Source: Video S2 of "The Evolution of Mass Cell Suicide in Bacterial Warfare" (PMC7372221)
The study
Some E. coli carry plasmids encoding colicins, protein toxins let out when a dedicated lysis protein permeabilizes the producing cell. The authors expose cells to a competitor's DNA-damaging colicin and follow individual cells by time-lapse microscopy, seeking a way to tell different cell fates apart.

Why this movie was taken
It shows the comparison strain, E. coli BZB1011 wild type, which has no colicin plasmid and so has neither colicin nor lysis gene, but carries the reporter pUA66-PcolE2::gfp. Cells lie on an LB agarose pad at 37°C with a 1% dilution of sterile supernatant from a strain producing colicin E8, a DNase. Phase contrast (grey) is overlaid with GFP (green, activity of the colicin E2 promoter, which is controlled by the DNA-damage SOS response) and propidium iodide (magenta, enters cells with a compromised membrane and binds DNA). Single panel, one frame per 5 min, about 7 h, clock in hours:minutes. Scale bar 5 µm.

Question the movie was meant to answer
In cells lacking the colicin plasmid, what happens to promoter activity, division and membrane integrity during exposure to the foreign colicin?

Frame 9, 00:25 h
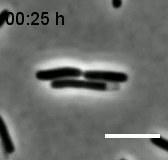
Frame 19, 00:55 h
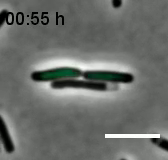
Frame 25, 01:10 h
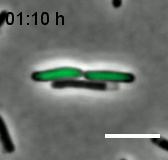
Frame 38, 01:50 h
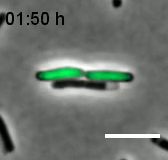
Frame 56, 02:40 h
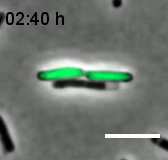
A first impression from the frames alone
Fast GFP-negative collapse that stays dye-negative for over six hours. Seen: between 00:15 and 00:20 the cytoplasm leaves one pole, growth stops at once and never resumes, no GFP appears, and no convincing dye signal follows. Inference: this cell probably failed by a route that neither SOS reporter nor dye records, so a two-colour classification could score it as an undamaged non-responder. Direct DNA cutting is not an obvious cause of turgor loss this fast. Envelope stress during toxin import, other supernatant components, light damage and transfer to the pad are alternatives.

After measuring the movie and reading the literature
Toxin-exposed bacterium abruptly shrivels before its damage reporter lights
One bacterium on a toxin-laced pad grew for 15 minutes, then within one 5-minute interval its contents pulled away from one end and growth stopped for good, with neither the damage reporter nor the dead-cell dye becoming visible; it is a single case, and the collapse itself resembles the shrinkage already known from DNA-damaging antibiotics.

The deciding tests (toxin-free pads, nuclease-dead colicin, receptor mutants) are not in any available movie, so what follows establishes an event, not its cause.

The event is real, in one of three cells. The lower cell elongates from 6.09 to 6.73 um in 15 minutes; within the next 5 minutes its dark cytoplasm shortens to 4.91 um and becomes denser, leaving a pale stub bounded by a faint rim at the right pole. This looks like plasmolysis: the protoplast retracts while the envelope stays. Growth never resumes. Its sisters keep lengthening and turn green from about 35 minutes. The collapsed cell shows no displayed GFP, and no PI comparable with the lysing cells of Video S3. Cautions: GFP has a display floor, S2 contains no PI-positive cell to prove the dye scaling, and this cell was paler than its sisters from the start and grew more slowly.

Collapse as such recurs. In Video S4, same strain and dose, about seven cells, found by eye, develop phase-light gaps from 25 minutes onward without visible dye, and the left sister in S2 acquires a gap late, after strong GFP. But none of those seven was GFP-negative, so the exact finding stands alone. Nor does collapse simply freeze the reporter. In S4 one cell stopped gaining GFP 20 minutes before its gap, three cells plateaued early with no gap, and another kept gaining apparent GFP afterwards, possibly spill from a bright neighbour. Early arrest, low GFP and collapse are therefore separable.

The published scoring removes the first reader's main concern. Methods count any cell that fails to divide for six hours as dead, and use PI, not GFP, to split the dead. By those rules this cell is 'killed, PI-negative'. Fig 2B prints it, pale pole included, without comment; the movie legend mentions only the two green cells. With undiluted toxin-free supernatant almost all wild-type cells divide, which argues against a frequent pad or light effect but cannot exclude one already injured cell.

The morphology is known. Wong and colleagues describe ciprofloxacin-treated E. coli whose cytoplasm retracts and densifies in about a minute, with irreversible arrest; theirs took up SYTOX Blue, which this cell's lack of visible dye does not match. What is left as new is this picture under a DNase colicin. Import-linked membrane disturbance stays possible, since DNase colicins can form transient channels, but the E8 domain binds superficially and the channels were not linked to killing.

I judge it a minor new case of a known death morphology, with about 55% confidence that E8 caused it by its ordinary killing route.

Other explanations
(1) Cell already injured by washing, drying or transfer, unrelated to E8; about 25%. For: pale at frame 1 and paling, slower than sisters, single very early case, 0 of 7 GFP-negative repeats; a rate of a percent or so would be lost in Fig 4A, which does not score morphology. Against: it was still elongating; PI-dark collapses recur in S4. (2) Envelope disturbance during toxin import, before any SOS response; about 12%. For: DNase colicins form short-lived channels in planar bilayers (stated in PMC3460906). Against: that paper ranks the E8 DNase as superficial/interfacial, finds content leakage mainly with E7 and E3, and says the channels were not linked to killing. Untested here. (3) Light or osmotic/drying damage; about 5%. Against: touching sisters had the same light and medium and kept growing. (4) Display, focus or splice artefact for the collapse; about 1%. Against: one cell only, persists over 6 h, also in published Fig 2B. The remaining few percent: other supernatant components.

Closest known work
PMC8055701 (Wong 2021, opened) is nearest: ciprofloxacin/kanamycin-treated E. coli form phase-light gaps within about 1 min, with a denser, plasmolysed cytoplasm and irreversible stop of elongation. Same: morphology, speed, arrest, and for ciprofloxacin the DNA-damage setting. Differs: antibiotic not colicin; condensed ciprofloxacin cells SYTOX-positive. Left as new: the same morphology in colicin E8-treated wild-type cells, PI-dark, and in one cell before displayed reporter GFP. PMC7372221 (source, opened): pictures the cell, does not describe the event. PMC3460906 (opened): E-type DNase domains on model membranes, E8 weakly perturbing; no cells. PMC4353708, PMC5292716, PMC4026351, PMC8561637: not opened, search openings only; these mention no target-cell plasmolysis.

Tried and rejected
Focus/splice artefact: rejected, one cell changes and sisters are continuous. PI hidden by scaling: not strictly excluded; S2 may be scaled separately from S3. GFP-negative repeat in S4: looked for, 0 of about 7; most S4 cells were GFP-positive at or soon after clock zero, so its clock or scaling is not comparable. 'Collapse freezes GFP' as a rule: dropped, because F, E and G plateau without or before a gap and A keeps rising (ratio to neighbour 0.32 to 0.41 to 0.35 in one fragment, 0.30 to 0.36 to 0.28 in the other; spill possible, not proved). 'All S4 cells PI-dark': S4 has a few cells that lose GFP late and look faintly purple at 235 min, with PI excess up to 16; these are not the gap cells. S4 growth arrest after gaps was judged by eye, not measured. First S4 crops were misplaced, redone in 19 and 31; late automated segmentation merged background and was not used.

